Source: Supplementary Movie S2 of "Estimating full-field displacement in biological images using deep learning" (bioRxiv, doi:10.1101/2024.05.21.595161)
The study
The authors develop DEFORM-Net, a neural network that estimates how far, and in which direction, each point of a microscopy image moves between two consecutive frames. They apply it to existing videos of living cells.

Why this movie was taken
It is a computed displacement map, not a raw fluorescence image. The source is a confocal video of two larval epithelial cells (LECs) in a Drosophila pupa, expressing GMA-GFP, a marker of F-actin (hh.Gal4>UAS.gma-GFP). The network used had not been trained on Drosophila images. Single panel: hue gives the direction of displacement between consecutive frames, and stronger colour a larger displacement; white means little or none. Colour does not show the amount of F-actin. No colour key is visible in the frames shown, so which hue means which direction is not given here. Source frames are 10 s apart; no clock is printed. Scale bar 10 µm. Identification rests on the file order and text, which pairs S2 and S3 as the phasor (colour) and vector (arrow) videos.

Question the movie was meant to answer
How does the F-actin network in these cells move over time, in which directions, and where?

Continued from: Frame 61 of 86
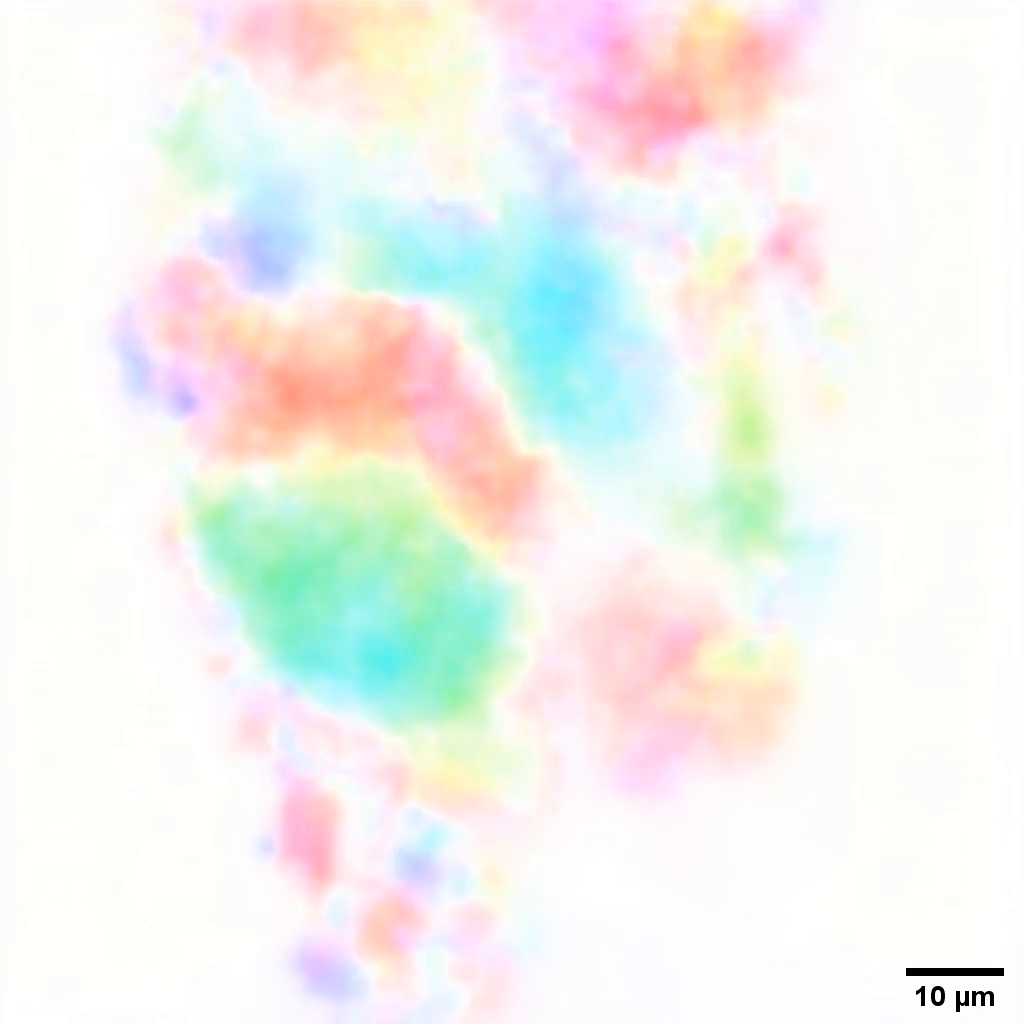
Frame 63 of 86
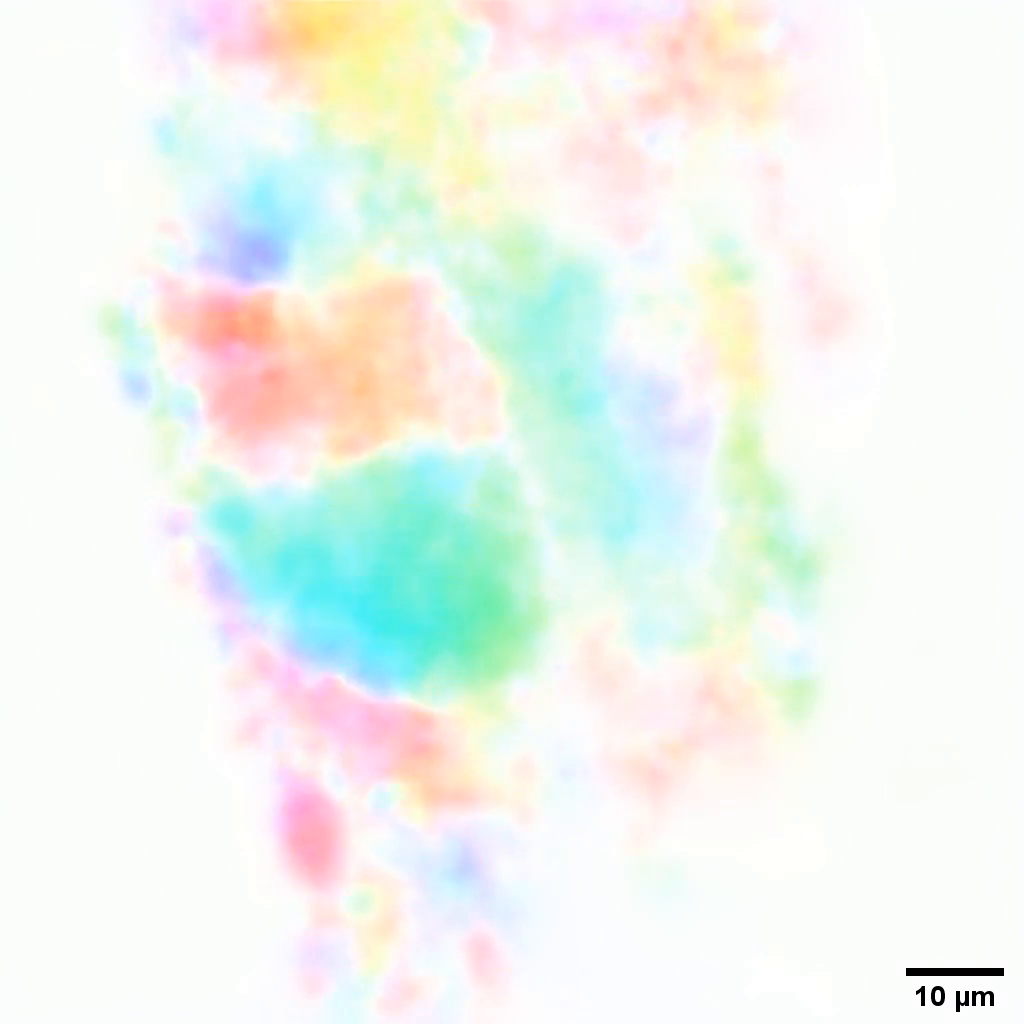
The first cell starts another contraction at its lower end while its earlier front moves on. The line below the mid-cell flow, where actin parts, advances unevenly: it rises about 9–12 µm in 20 s beside the seam but hardly moves on the outer side. The mid-cell flow thus loses the limb it had along the junction and becomes a paler block, while the downward flow below stays strong. An opposing, upward strip, about 20 µm long, becomes distinct beneath it, so actin converges at the lower end. This is a new focus, probably recruiting myosin II; the uneven line above it marks dispersing or stretched cortex, not a focus.

The neighbour's upper flow pales and extends down into a weak strip about 40 µm long, and the upper part of its lower region reverses while the rest fades, mostly in the last 10 s. The place where its flows meet is moving down the cell, so this reversal fits a focus shifting toward the lower end better than recoil.

The strip now roughly matches the first cell's downward flow across the mid-seam but opposes its mid-cell flow higher up. Adhesive drag is possible, but coincident flows could look the same.

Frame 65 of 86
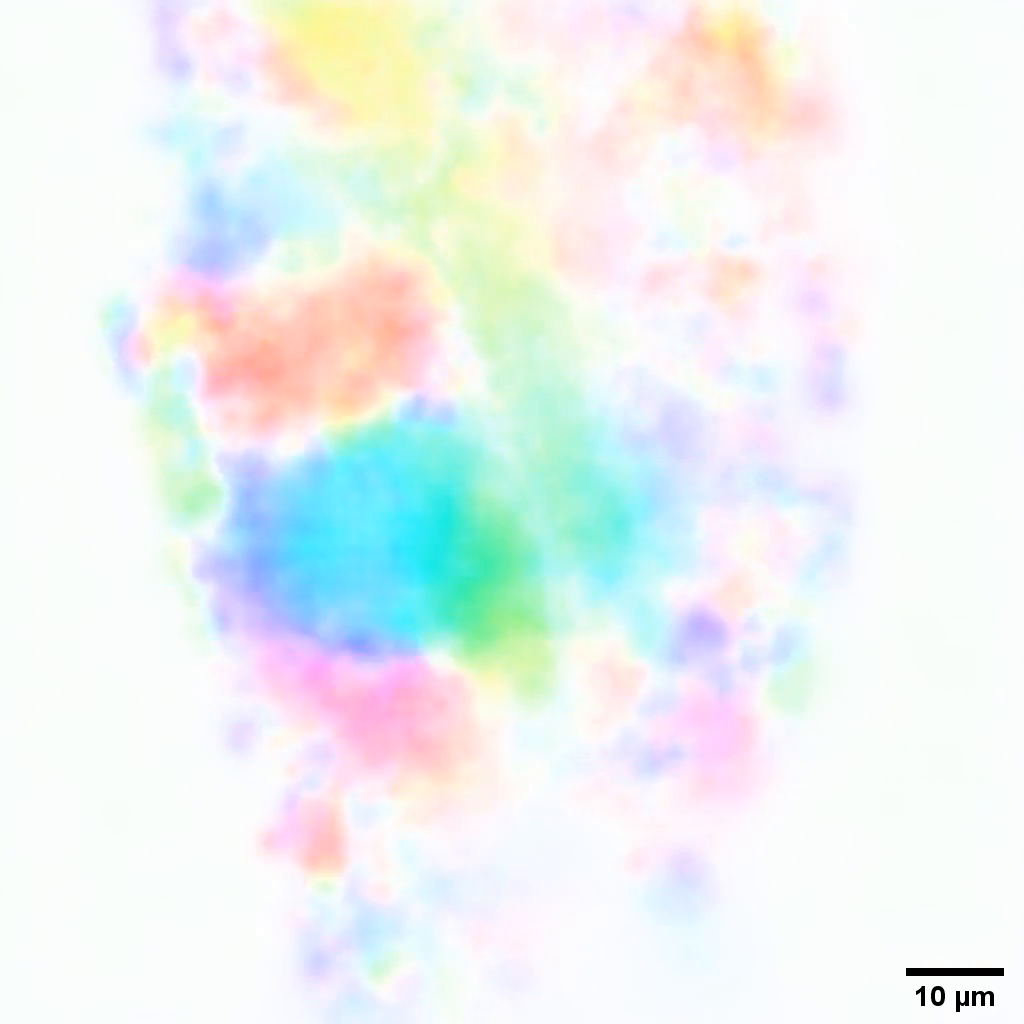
The first cell's lower end is organising around one centre. Its downward flow strengthens, mostly in the first 10 s, while the lower line rises about 5 µm and the opposing strip thickens behind it. Directions now fan more widely and complete a clear cycle around that line, pointing inward, and F-actin gathers there in the paired video. Probably a myosin II focus is drawing in actin from several sides.

The upper line also rises about 4 µm, first toward the seam and then on the outer side, so the lag I described there was brief. Actin parts at this line: above it the network follows the older front toward the upper end, and below it actin feeds the new focus. The mid-cell cortex is probably being stretched or thinned between them.

The neighbour's strip turns slightly while its outer flow breaks into scattered motion; a patch below it strengthens, then pales within 10 s, too briefly to establish a pulse. The mid-cell flow retreats several micrometres from the seam, softening the mismatch there, but any adhesive drag remains unproven.

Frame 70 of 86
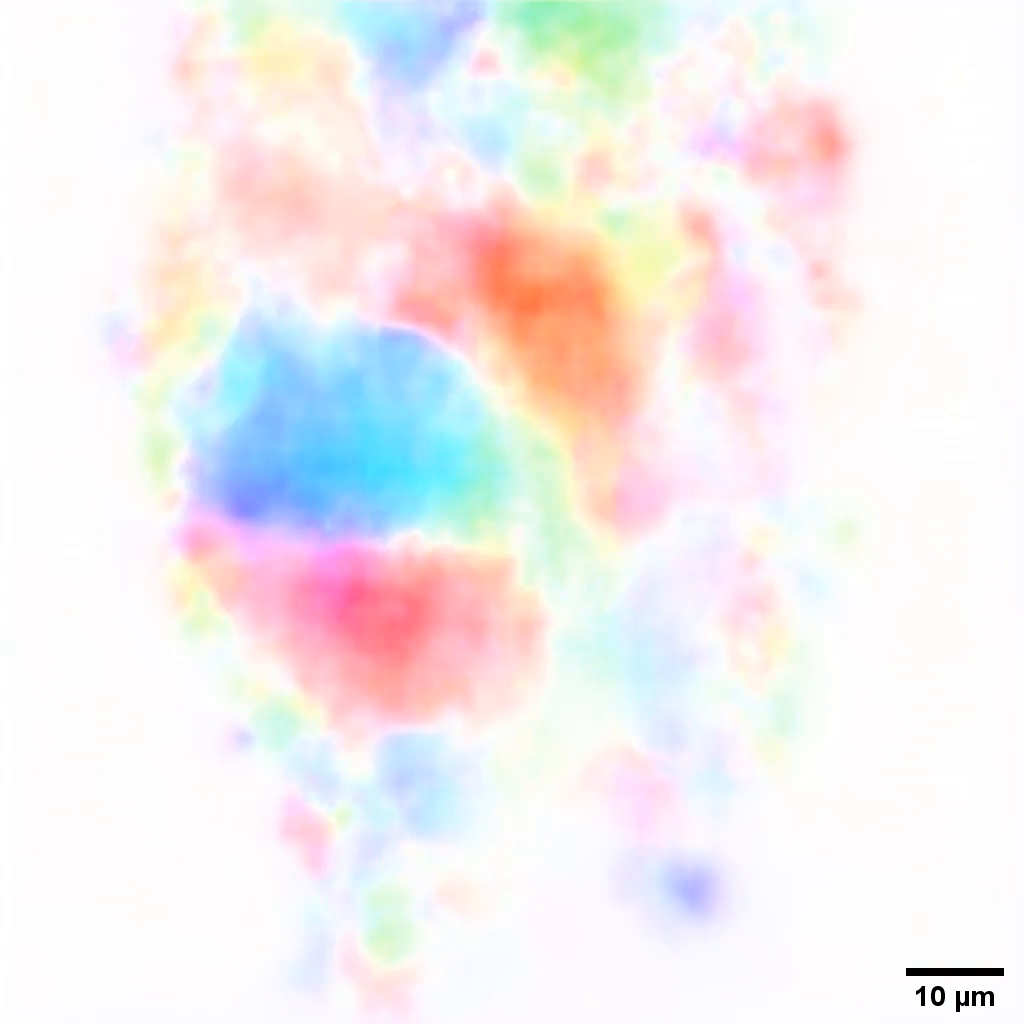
The first cell's pulse is travelling and is now organised as a band rather than the single centre I described. Its lower, converging line rises about 12 µm in 50 s (again near 0.2 µm/s) and straightens across most of the cell's width. The flow behind it strengthens and widens to over 35 µm, while actin in the flow above the parting line reverses first beside the seam and, by 30 s, on the outer side. Probably a myosin II-rich band is advancing, drawing in actin from both ends; in the paired video it has dense F-actin behind its leading edge.

In the neighbour, the strip's upper part turns gradually, then strengthens sharply in the last 10 s toward the upper end, where actin converges, probably a new pulse. Its lower part moves downward faster for 20–30 s before fading. Down there, both cortices move alike, yet a narrow line at the junction moves less. That weakens adhesive drag as the explanation and favours coincident flows. Higher up, nearly opposite motion now sharpens across the seam.

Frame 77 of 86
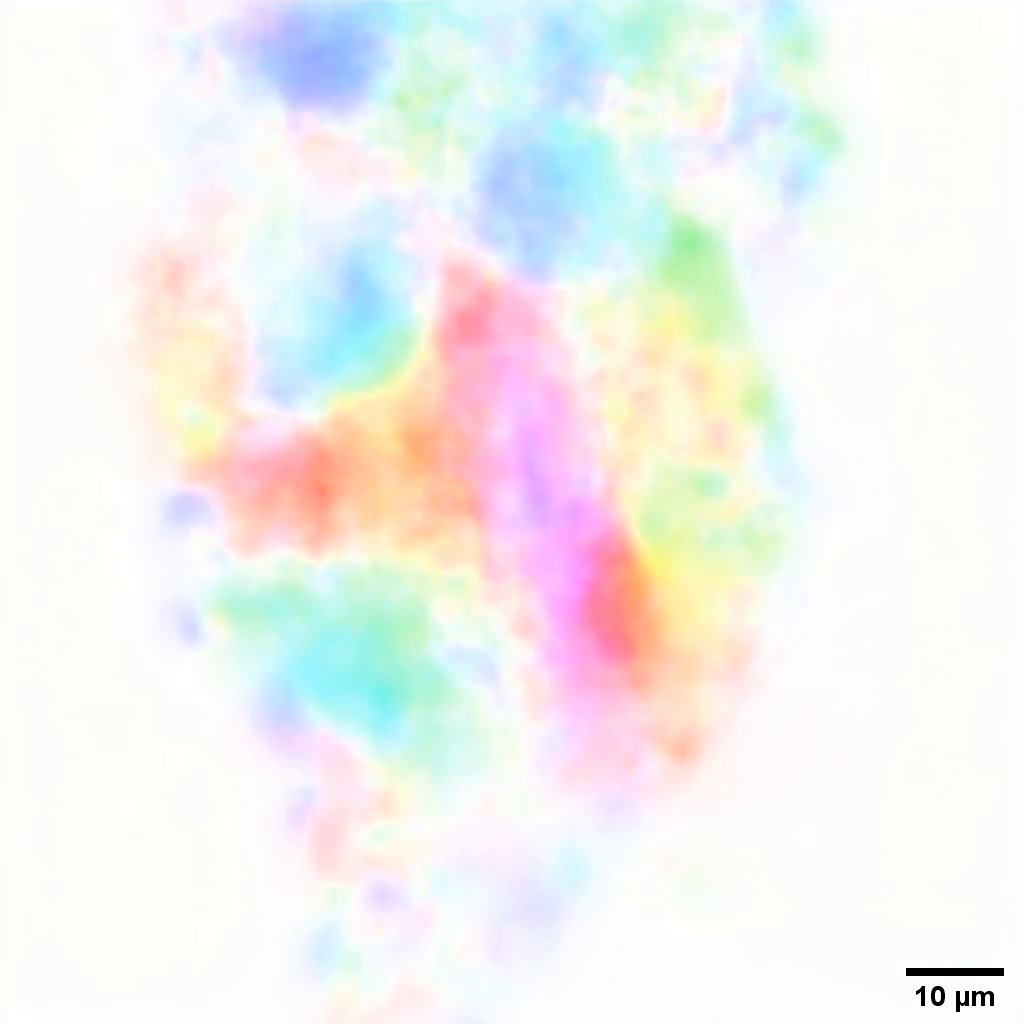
The two LECs briefly move together, then their networks turn apart. The neighbour's new pulse, suspected earlier, is confirmed: its flow strengthens for 20–30 s toward a converging, F-actin-rich upper end while the first cell's upward flow also peaks, and the two join across the seam. The tail and upper cells do not share this step, so drift does not explain it; coincident pulses or adhesive coupling probably contribute.

In the first cell, the converging line I described as a straight band tilts: it rises about 20 µm or more beside the seam but only about 12 µm on the outer side in 70 s. The flow ahead shrinks and fades, while from about 50 s a downward lower-end flow grows to nearly 30 µm across, with actin parting between. Probably myosin II activity keeps advancing while another cortical region engages behind it.

In the last 20 s, the neighbour's compact flow becomes a strip over 50 µm long beside the junction, with an opposing flow above and its outer side moving inward to meet the strip. Actin therefore converges across the cell's width as well as along it, strongest in its lower half, so the focus is shifting down the cell.

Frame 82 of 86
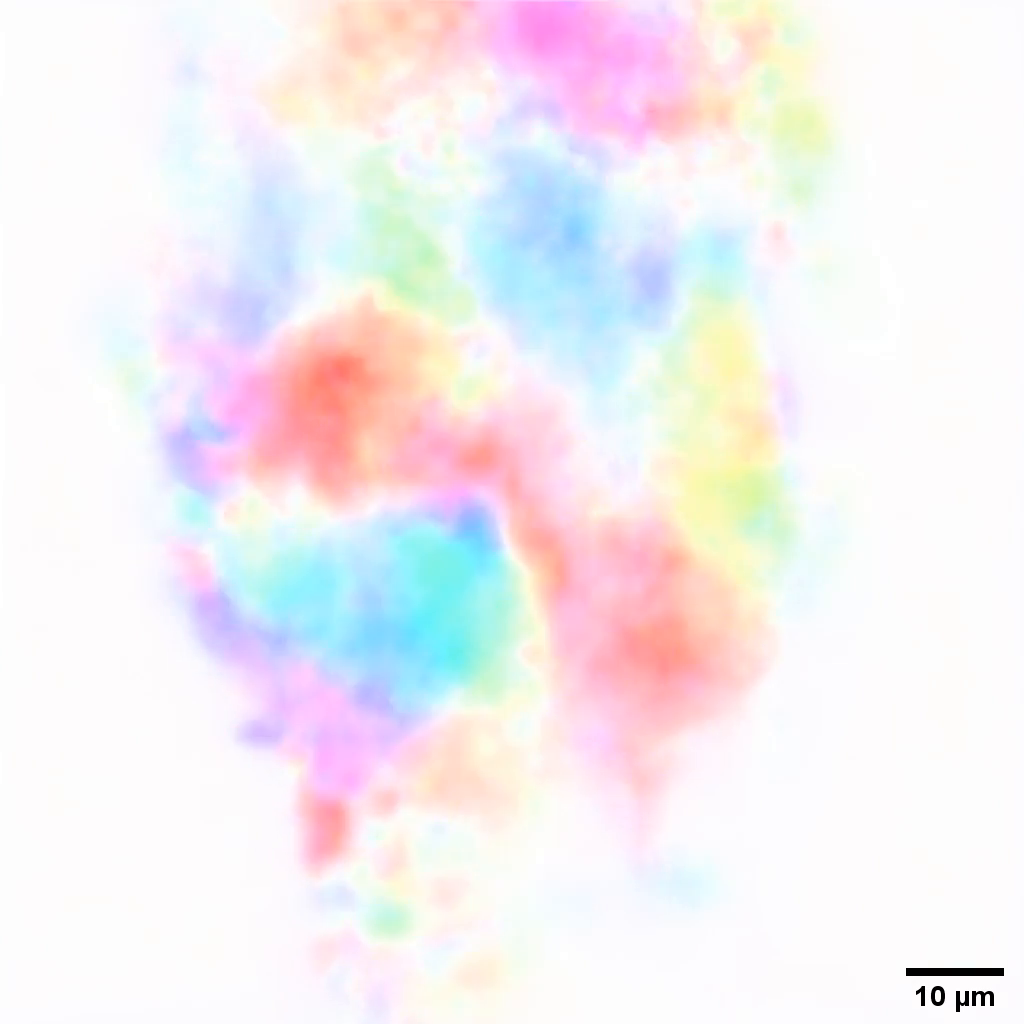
The first cell starts another contraction at its lower end while its earlier front slows, and the neighbour's flow turns into line with it, so their networks move together high along the seam. In the first cell, the mid-cell flow, its converging front and the parting line beneath it move about 5–9 µm toward the upper end in 50 s, slower than before (near 0.15 µm/s). The flow ahead fades within 30 s. The downward lower-end flow strengthens mostly between 20 and 40 s, reaching about 30 µm across, and meets upward-moving actin beneath it. That new converging line appears about 200 s after the last. Probably myosin II engages successive stretches of cortex.

In the neighbour, the strip gradually turns, pales above and condenses into a domain about 20 µm across at the lower end, as an opposing flow extends some 10 µm down behind it. The inward flow from the outer side largely disappears, so contraction across its width was brief.

By the end, one arch spans both cells, while nearly opposite motion sharpens along some 20 µm below it. That border lies several micrometres inside the first cell, so its own cortex, not the junction, probably takes up most of the shear.

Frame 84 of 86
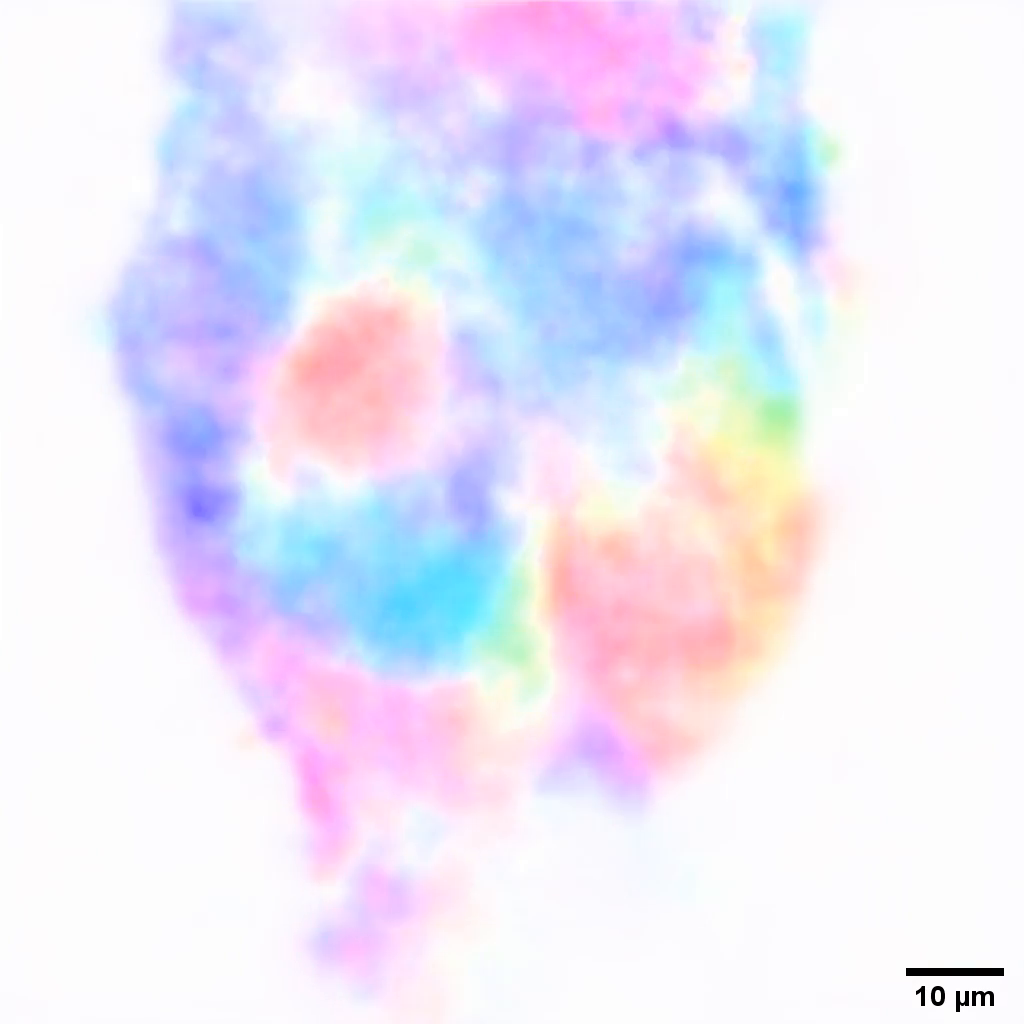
The first cell's network keeps its opposing flows while a broader displacement is added on top, and the arch joining the cells breaks. The arch pales at the seam within 10 s; by 20 s the first cell's mid-cell flow is an isolated patch about 17 µm across. Actin along that cell's outer side now moves together over some 60 µm, and the neighbour's upper outer edge joins it in the last 10 s; the tail and upper cells share part of this sideways step. Part of the arch's loss is therefore probably tissue movement or drift, rather than abrupt loss of myosin II pull or adhesion.

Cortical activity continues beneath this: at the first cell's lower end, patchy motion becomes an upward flow about 28 µm wide, and its converging border with the downward flow above rises roughly 4 µm. The new focus there is therefore strengthening.

In the neighbour, both opposing flows broaden, to about 25 µm each or more, and directions run through a full cycle between them. They move toward each other, so actin is converging in mid-cell, between two F-actin-rich regions in the paired video.

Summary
The two LECs carry contractile actin networks that move in local, recurring flows for about 14 min, with no lasting motion as one sheet. In the first cell, actin converges along lines that arise near the lower end about every 200 s and travel upward at about 0.2–0.3 µm/s. The actin itself moves at no more than about 0.1 µm/s, so these are contraction fronts recruiting new cortex, not material carried along. In the paired vector video, F-actin is densest just behind each front and actin parts between successive fronts. The neighbour works differently: contraction alternates between an upper and a lower focus, overlapping more later on, and after a focus forms actin streams one way toward the next. The cells fall in and out of step, sharing flow near 9–9.5 min and briefly near 12 min. Probably myosin II drives the foci, as it colocalises with LEC actin foci in other work (PMC7132776), but myosin, force and adhesion were not imaged. Some brief steps (near 5.5–6 and 14 min) probably include drift or tissue movement.

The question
The movie answers it well when read with its vector partner. It shows where labelled actin moves and when: fronts travelling up the first cell (frames 19–41, 38–65, 60–82) and foci forming alternately low and high in the neighbour (low around 11–19 and 33–41; high around 21–32 and 45–53). The map alone has no direction key, but the paired arrows, and movement of the fluorescence itself, show that the main meeting lines are convergent. The bright junction in the paired video confirms the cell border, and the blank surroundings are mostly unlabelled. The network was not trained on Drosophila, yet strong vectors agree with the fluorescence; weak, patchy ones need more caution.

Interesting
1. The first cell's fronts recur every 190–220 s, near the 180 s pulse period reported for LECs (PMC7132776). One front travels about 40 µm in 190 s, several times faster than the actin, and F-actin peaks 30–40 s after convergence. This suggests an actomyosin wave with a favoured lower-end origin. I am fairly sure of the recurrence and travel, less of the mechanism. Test with myosin II and Rho sensors and Rho-kinase inhibition.

2. The neighbour's one-way strips (frames 21, 44, 70) are explained by alternating foci: as one stops gathering, the other draws actin along the cell. Migrating LECs in other work alternate two foci (PMC7132776), so the neighbours may be in different behavioural states. I am fairly sure of the alternation, unsure of the states. Test by following both cells for longer and by local cortical ablation.

3. Matched and opposed motion alternate beside the junction. In several mismatches (frames 21, 50, 82) the border lies about 4–8 µm inside the first cell, while actin at the junction moves with the neighbour; in others (frames 15, 36) it lies at the junction. Adhesions may couple a strip of cortex to the neighbour intermittently. I am fairly sure of the position, unsure of the cause. Test with a junction marker and E-cadherin knockdown.

